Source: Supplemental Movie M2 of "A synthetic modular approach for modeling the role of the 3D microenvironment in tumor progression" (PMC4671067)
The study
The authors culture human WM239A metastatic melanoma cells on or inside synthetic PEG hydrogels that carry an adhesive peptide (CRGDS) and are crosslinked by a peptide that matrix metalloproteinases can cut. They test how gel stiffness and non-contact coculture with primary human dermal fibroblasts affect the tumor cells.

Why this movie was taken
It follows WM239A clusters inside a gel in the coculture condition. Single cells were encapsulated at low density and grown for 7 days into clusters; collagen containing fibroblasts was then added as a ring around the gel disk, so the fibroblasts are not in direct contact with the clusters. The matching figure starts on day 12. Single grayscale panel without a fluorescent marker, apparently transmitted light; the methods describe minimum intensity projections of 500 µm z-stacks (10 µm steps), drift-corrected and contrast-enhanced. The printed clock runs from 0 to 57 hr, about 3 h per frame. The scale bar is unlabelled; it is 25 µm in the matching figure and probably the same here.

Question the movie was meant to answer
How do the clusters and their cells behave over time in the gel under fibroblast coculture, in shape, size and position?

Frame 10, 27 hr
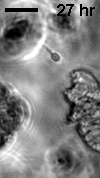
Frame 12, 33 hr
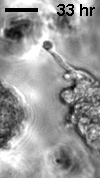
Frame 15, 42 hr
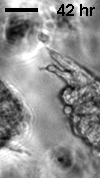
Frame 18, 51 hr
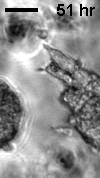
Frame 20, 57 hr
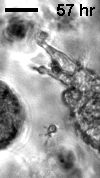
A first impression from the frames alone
Second escapee leaves through gel that the colony and its small satellite bodies occupied about 40 h earlier. Seen: in frames 1-4 the lower flank reaches further into the gel, with small bodies just outside it; the flank then draws back and the bodies fade by about frame 5. The process at 48 hr and the teardrop at 51 hr cross almost the same spot, judged against the nearby blurred object, which barely moves. This revises Note 6, which took the new exit site as evidence against a pre-made track. Inference: earlier occupation, proteolysis or debris may leave the gel soft or fluid-filled long after the flank withdraws, giving the colony a spatial memory of easy exits. By 54-57 hr the body has gone several micrometres beyond the old site and stalls, as if the easy gel ended. Depth overlap is unproven.

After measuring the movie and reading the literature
Late escaping cell crosses formerly occupied spot, possibly coincidence
In one cluster, one late-leaving small body crosses, in the flat image, a spot where tiny bodies sat about 42-51 hours earlier, but depth is unknown and gel movement and chance could explain the match, so it does not show that the gel remembers easy exits.

A melanoma colony in an MMP-cleavable gel sheds a second small body between 48 and 57 h. The first reader noticed that it crosses gel where small bodies sat beside the colony at 0-9 h, and proposed that vacated gel stays easy to enter. The two decisive tests, depth and gel state, cannot be run on this movie. The evidence is one event in one colony.

Seen: the early bodies are real. Texture at the site is 16-18 in frames 1-3, 9 in frame 4, 4-11 until frame 17 and 23-28 in frames 18-20, against 3-7.5 in control gel. In raw pixels the teardrop lies about 2 um from the early bodies at 51 h and about 7 um away at 57 h.

Not borne out: a lasting withdrawal of the lower flank. It recedes about 3-4 px by 9-15 h, is back by 42 h, just before the exit, and recedes again; only the left corner seems to stay back, by eye. The reference object shifts by several pixels, and landmarks drift in different directions. Aligned on the blob, the distances are 5-13 um; aligned on gel just below the site, about 2-6 um at 51 h, with one alignment keeping the overlap. Registration therefore neither secures nor excludes the match. The stall rests on two frames.

Depth: the colony's look changes around 15-21 h and published early panels differ in focus, but measured sharpness of early and late bodies is similar, so I do not claim different depths.

Controls: 1 of 3 separate exit sites was earlier occupied. Chance gives at least one such match with probability about 0.27-0.38 at an 8-10 px tolerance, but 0.03 at 6 px. A strand did extend along the first escapee's path within hours, which favours path reuse in principle. No other movie allows the test.

Inference: coincidence with small gel movement (about 55%) is the leading reading; a persistently protrusive edge (20%), gel memory (15%) and refocused early bodies (10%) remain. Soluble proteases spreading over 100 um in such gels make micrometre-scale memory less expected.

The paper shows invasion from this colony but not site reuse; Fig. 3f ends at 36 h. Invasion along pre-made tracks is known. Many colonies with beads and z-stacks would be needed. Low interest.

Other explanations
1. A persistently active site: this part of the edge repeatedly protrudes, without gel memory (about 20%). For: a rounded lobe sits just above, near (65-70,115-122), in frames 7-9, and Fig. 3f shows a loop there at 15-24 h. Against: no cell can be followed from frames 1-4 to frame 17.
2. Locally softened or fluid-filled gel makes a lasting easy exit (about 15%). For: the links are MMP-cleavable, raw overlap is close, sharpness is similar, and in this same colony a strand extends along the first escapee's path within about 6-9 h, so short-term reuse of a path looks possible here, though following does not prove altered gel. Against: no gel readout, no depth match; the two other sites were not earlier occupied; soluble proteases can diffuse over 100 um and degrade such gels in bulk, which weakens a micrometre-scale memory.
3. The early bodies never left, went out of focus and reappear as the escapee (about 10%). For: they fade as the appearance changes. Against: a process emerges from the flank at 48 h before the teardrop at 51 h.

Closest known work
Nearest opened: PMC9110550 (passages): tumour cells invade laser-cut microtracks in collagen; same idea that pre-made space supports invasion, but the tracks are engineered and visible. PMC10980809 (passages): bicontinuous hydrogels guide rapid migration; its introduction says microtracks can develop during matrix remodelling; no retreating colony edge. PMC12683216 (passages): GPQGIWGQ-linked gels often degrade in bulk and soluble MMPs reach over 100 um; bears against a purely local memory. PMC4671067 (passages): the source; single and collective exit, not site reuse. PMC6170409 and PMC10147656 seen as abstracts only: pericellular remodelling and in situ microrheology. Left as new, if true: delayed (about 40 h) exit through a vacated colony border in a synthetic gel; this is unproven.

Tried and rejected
Phase correlation of background windows disagreed between windows. A texture-based flank finder was confused by the bodies. Multi-angle edge finding failed in some frames; only the 125-135 degree lines are used, and they too misread single frames. Direct matching of glow and colony windows to frame 18 was poor or hit the search limit. Gel windows to the left and lower left gave inconsistent shifts. The sharpness ratio was too weak to settle depth. An earlier count of four exits was corrected to three because the strand reuses the first escapee's site. Fig. 3f could only be compared by eye.

